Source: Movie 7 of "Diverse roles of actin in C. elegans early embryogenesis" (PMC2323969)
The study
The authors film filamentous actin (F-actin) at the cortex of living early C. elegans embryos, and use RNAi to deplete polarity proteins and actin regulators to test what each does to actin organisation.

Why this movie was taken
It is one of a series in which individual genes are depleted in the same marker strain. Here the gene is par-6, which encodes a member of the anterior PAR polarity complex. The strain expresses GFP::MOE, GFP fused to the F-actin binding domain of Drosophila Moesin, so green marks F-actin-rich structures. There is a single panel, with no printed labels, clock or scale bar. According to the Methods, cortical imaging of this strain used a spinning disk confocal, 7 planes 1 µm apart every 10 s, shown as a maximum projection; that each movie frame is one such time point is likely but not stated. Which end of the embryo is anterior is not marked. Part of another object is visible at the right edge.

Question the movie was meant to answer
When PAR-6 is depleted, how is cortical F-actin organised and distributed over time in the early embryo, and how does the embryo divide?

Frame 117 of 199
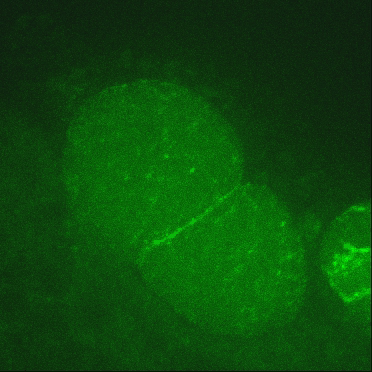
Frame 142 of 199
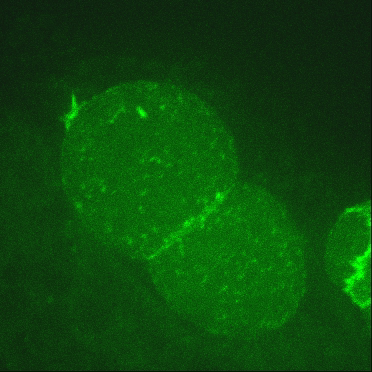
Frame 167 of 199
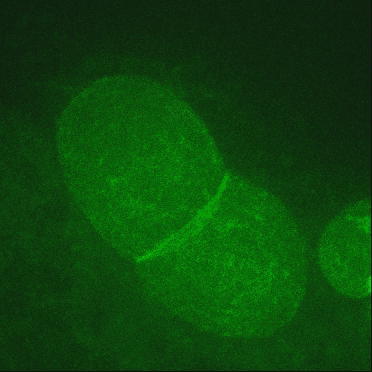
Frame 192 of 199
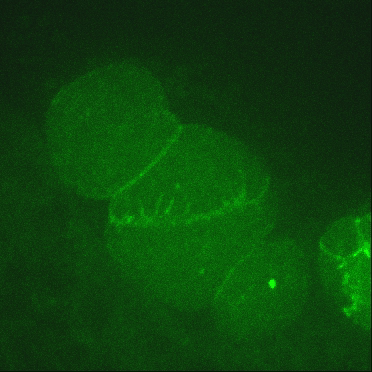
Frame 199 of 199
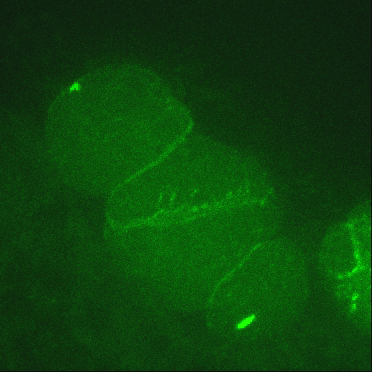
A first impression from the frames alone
Row of spaced finger-like F-actin bundles next to an older contact. Several short, roughly parallel bundles stand off the contact, clear at 182, longest around 192-193 and fragmenting by 199. At 187 one curls into a hook or loop near a bright focus. They occur at the older contact and are not seen at the newly made borders. They could be filopodia from the inner near cell reaching over its neighbour, retraction fibres left as the contact swings, or F-actin-lined wrinkles in compressed membrane. The background does not mention them.

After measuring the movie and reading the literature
Actin fingers between touching embryo cells
In one worm embryo lacking PAR-6, a row of short actin-rich fingers stands along the older contact between its two middle cells after the second round of division; they probably are the finger-like projections already reported at cell contacts in two- and four-cell worm embryos.

First, the limits. This is one contact in one par-6(RNAi) embryo with one actin marker. No membrane marker, single-cell label or z-section exists, so whether the structures are protrusions, and which cell owns them, is untested. A comparable long row was seen in 0 of the 4 other embryos that reach four cells.

What is seen is solid. After the second division the embryo becomes a near-linear chain of four cells. The first-division contact, now between the inner cells, tilts so that they overlap in projection. From about frame 181 short F-actin bundles stand on one side of it. Tracks about 15 px apart persist for about 9-18 frames, at several to more than ten background SD. Steep elongated objects rise from 0 at frames 171-174 to 2-6 at 185-197, against 0-1 in a control region. The new upper border had none in 16 frames. On an assumed 50 um embryo they are about 1.5-4 um long and 2-3 um apart. The cruder peak count misses them in 8 of 20 frames, so detection depends on the measure.

Two details need trimming. The 'hook' at 187 is probably a finger beside a passing comet, since the bright object is gone at 188. Fragmentation by 199 is weak.

Shorter spikes project from the two-cell contact in par-1(RNAi), par-2(RNAi) and, more crudely, control: 3 of 5 movies, by eye. Automated counts do not cleanly support a genotype comparison, and the early control contact was low. cdc-42 and arx-1 are uninformative because of contrast. Control four-cell contacts are seen edge-on, where fingers within the interface would merge with the line; that tilt exposes them here is inference.

The source paper does not describe them in the passages found; Figure 3, its par-6 figure, ends at first cytokinesis. Hirani et al. 2019 do report the nearest thing: 'intercalating CYK-1-tipped finger-like projections were also observed at regions of cell-cell contacts at both two- and four-cell stages'. Position, stage and shape agree.

The best reading is contact filopodia seen obliquely (about 65%), one of the options the first reader listed. Wrinkles (18%) and retraction fibres (13%) remain. What is left as new is only a long, minutes-lasting row in one par-6(RNAi) embryo. A PAR-6 effect on length or persistence is not excluded, but 1 of 1 against 0 of 4, with different contact orientation and follow-up, cannot establish it. The observation is sound and the phenomenon most likely ordinary.

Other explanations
Wrinkles or actin-lined ridges in a compressed, tilted contact, about 18%. FOR: parallel, spaced, long-lived, and seen only in the embryo whose contact is tilted. AGAINST: spikes in par-1 and par-2 project sideways as separate rods (by eye). Untested without a membrane marker; Hirani et al. warn that folds can mimic such signal.
Retraction fibres as the contact swings, about 13%. FOR: they appear while the middle contact rearranges. AGAINST: spikes also occur at two-cell contacts without this swing, and fingers are brightest well after the main shape change at 172-178.
Actin comets, about 2% for the row: comets move at a mean 0.22 um/s while these hold position; the focus at 186-187 may be one.
Noise or display artefact, about 1%.
PAR-6-specific effect on length or persistence: a modifier of the above, not excluded. FOR: the long row is in 1 of 1 par-6 and 0 of 4 other four-cell embryos. AGAINST: one embryo, with a contact orientation the others lack, and shorter spikes in other genotypes.

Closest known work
PMC6679585 (Hirani et al. 2019), opened (passages and Fig. 2 legend, image not seen). Same: finger-like projections at cell-cell contacts at two- and four-cell stages, with a membrane marker and the formin CYK-1 at their tips; it cites this source paper. Differs: CYK-1::GFP and a membrane probe instead of GFP::MOE; no par-6 depletion of contact fingers in the passages read. Left as new: only that GFP::MOE shows a long, minutes-lasting row at a tilted old contact in one par-6(RNAi) embryo. PMC11030239, opened: many small cortical protrusions in ced-10(t1875) embryos, not rows at a contact. PMC3254656, PMC7279410 and PMC6776615: abstracts only, no such fingers mentioned.

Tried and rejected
Peak counts per 100 px along straightened contacts, two sides: control four-cell 0.00 and 0.42; control two-cell (frames 80-110) 0.13 and 0.26; par-6 two-cell 0.55 and 0.12; par-2 four-cell 0.00 and 0.16; par-2 two-cell 0.27 and 0.87; cdc-42 four-cell 0.00 and 0.00. These are not a clean genotype comparison: large foci, a cell junction, passing comets and a ring on the par-2 contact contribute. The par-2 two-cell rate is as high as the par-6 finger side, so the metric does not by itself single out fingers. par-1 was not measured, only viewed (overexposed). Because of this the par-6 two-cell contact was not counted as a repeat. Ownership could not be decided from a projection. A comet explanation was rejected for the row.

